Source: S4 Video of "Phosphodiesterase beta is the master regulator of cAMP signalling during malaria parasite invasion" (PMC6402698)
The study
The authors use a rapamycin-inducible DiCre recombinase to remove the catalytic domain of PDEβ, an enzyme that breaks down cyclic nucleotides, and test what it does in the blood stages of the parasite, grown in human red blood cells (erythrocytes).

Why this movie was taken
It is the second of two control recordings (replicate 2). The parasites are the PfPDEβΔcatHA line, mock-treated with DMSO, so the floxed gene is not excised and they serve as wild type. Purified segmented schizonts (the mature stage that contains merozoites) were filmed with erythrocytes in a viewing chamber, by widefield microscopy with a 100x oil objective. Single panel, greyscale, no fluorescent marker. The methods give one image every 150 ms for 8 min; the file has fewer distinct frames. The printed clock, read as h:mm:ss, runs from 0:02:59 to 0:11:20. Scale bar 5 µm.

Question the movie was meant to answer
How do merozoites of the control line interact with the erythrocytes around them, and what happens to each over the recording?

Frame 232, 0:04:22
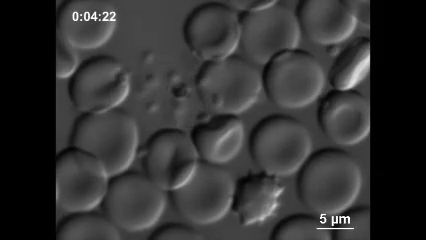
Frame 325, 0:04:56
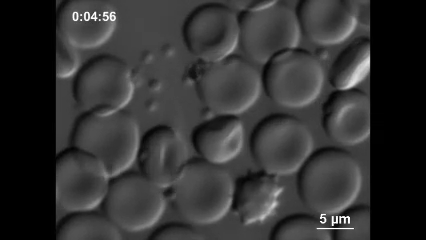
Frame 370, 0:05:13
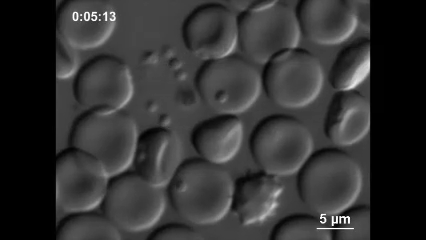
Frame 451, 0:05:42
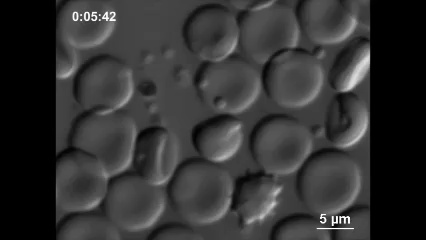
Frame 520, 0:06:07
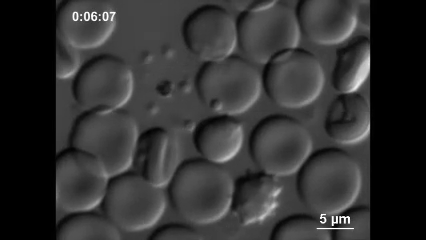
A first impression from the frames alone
Over two minutes between strong pulling with recoil and echinocytosis. Frames: the cell is grooved from about 0:04:15, smooth in outline by 0:04:33, and then nearly smooth except for a small bump at the contact edge. Corners appear only from about 0:06:39 and it spikes all round by 0:07:04. The published delay after completed entry is about half a minute (PMC4344246). Inference: either the committing step (entry or rhoptry discharge) came late, at the persistent bump, or the host has a slow trigger such as gradual calcium loading to a threshold.

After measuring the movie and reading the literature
Slow spiking of one attacked red cell
One red cell that malaria parasites had tugged strongly spiked only about two minutes later, but parasites stayed attached for roughly another half-minute and one probably entered then, leaving an apparent pause of about 90 seconds that was not shown to repeat in other cells.

What could not be shown comes first. No film here marks rhoptry discharge or calcium, so the trigger is untested. Entry could be timed, and only by inference, in one cell of S4. My first idea, that all these recordings are slow after entry, was tested by following S3 closely and was not supported: its right cell shows corners about 15-45 s after its candidate contacts ended and its lower cell about 25-40 s after, both close to published values; its top cell was visited until near onset.

The observation itself holds for the one cell named. The left-hand cell of S4 is grooved from about 4:14 to 4:29 while merozoites work at its right edge, and is round again by 4:30. Its edge departs for good between 6:35 and 6:49 at four of four angles, and its whole appearance drifts from about 6:28, while three uninvaded neighbours show no such climb. Field drift and frozen frames are excluded. Recoil to corners is about 125 s. The edge test is imperfect: in S3 it also flagged a control cell at two of four angles.

The gap is not empty. Two merozoites remain outside the edge after recoil. The lower vanishes at about 4:56. The upper fades at one fixed place, its dark signal falling from 33 grey levels at 4:44 to baseline by 5:08 (pictures). This looks like entry seen edge-on, although leaving focus cannot be excluded and no parasite is clearly resolved inside later. So the first reader's late-entry option is the better half of the interpretation. The entry came by about 5:08, not 30 s before spiking; no merozoite is seen on the edge from 5:10 to 6:37.

About 85-95 s then remain. The nearest paper gives mean pauses of 31-38 s at 37 C (PMC4344246); another gives a median near 40 s and suggests that onset is set by an earlier stimulus (PMC7644091). This cell is slow, but it is one cell. In S6 and S7 spiking also comes late after pulling, but contacts continue and entry was not timed. S5 shows contacts and no new crenation in sampled frames. Calcium loading to a threshold is untested here and is disfavoured by chelation work.

The source paper counts deformation, echinocytosis and invasion per rupture (Fig 4C); S4 Fig has no host-cell timing, and the passages read give none. The finding is real and mostly ordinary: a late entry followed by one long pause.

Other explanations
1) Commitment (discharge) at the 4:14-4:29 pull, with spiking timed from it: 0.3, overlaps the best explanation. For: recoil marks the Ca2+ flux before entry in PMC8206130; onset at a set time after the stimulus in PMC7644091. Against: two merozoites then sat outside for 20-30 s. Not testable without a marker. 2) The upper merozoite detached or left focus: 0.25. For: other merozoites pass at 4:58-5:07, the lower one vanishes quickly at 4:56, and no clear parasite is resolved inside afterwards (only a faint bump). Against: gradual loss at a fixed spot. 3) Fresh entry about 30 s before 6:39: 0.05; none seen at the edge from 5:10, but entry from above or below cannot be excluded; the dark residual body brushes the edge at about 5:33-5:49. 4) Slow shared condition across recordings: 0.25. For: no stage temperature is stated; S6 and S7 crenate late after pulling. Against: S3 right and lower cells. 5) Non-specific crenation: 0.03; uninvaded neighbours stay smooth. 6) Drift, clock or compression artefact: 0.02. 7) Calcium loading to a threshold: 0.05, untested here; BAPTA-AM-loaded hosts crenate normally in PMC4344246.

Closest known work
Nearest: PMC4344246 (opened in passages): 37 C, entry 10-11 s, end of entry to echinocytosis means 31-38 s, 20-60 s as general introduction; same sequence, and echinocytosis without entry under R1/RON2 block. Left as new: one wild-type cell at about 85-95 s after apparent entry, which may be only a tail value (the plotted full range was not viewed). PMC7644091 (opened): pause median about 40 s; onset seems set by an earlier stimulus. PMC11441699 (opened): RON11-deficient merozoites stay engaged longer and echinocytosis is later, without entry. PMC8206130 (opened): recoil coincides with Ca2+ flux before entry; sphering begins at once. PMC8184214 (opened): events unfold over about 2 min, which already covers most of this interval. PMC6033891 and PMC10393984 (opened): no helpful timing in the passages found.

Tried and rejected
Recording-wide slow pause: tested by close tracking of S3 and not supported. S3 right cell: a merozoite at the lower edge is lost at about 1:22, another leaves the upper right at 1:42-1:48, and corners appear at about 1:55-2:05 (first radius deviation 1:59, other angles 2:09-2:33), i.e. about 35-45 s after the first and about 15-20 s after the last. S3 lower cell: surface bodies to about 1:50, onset 2:15-2:28, about 25-40 s. S3 top cell: contacts continue to about 2:46, onset 2:45-3:23, no pause measurable. S4 right cell: folded from about 4:56, visited at 5:42-5:46 and again from 6:15, so no entry time. S4 lower-left and top cells: entry not timed. Outline roughness over the whole edge reacted late and to a passing body; the lower-merozoite box is crossed by passing bodies; the 6-SD threshold marks onset late. Other onsets are by eye, good to about 10 s.

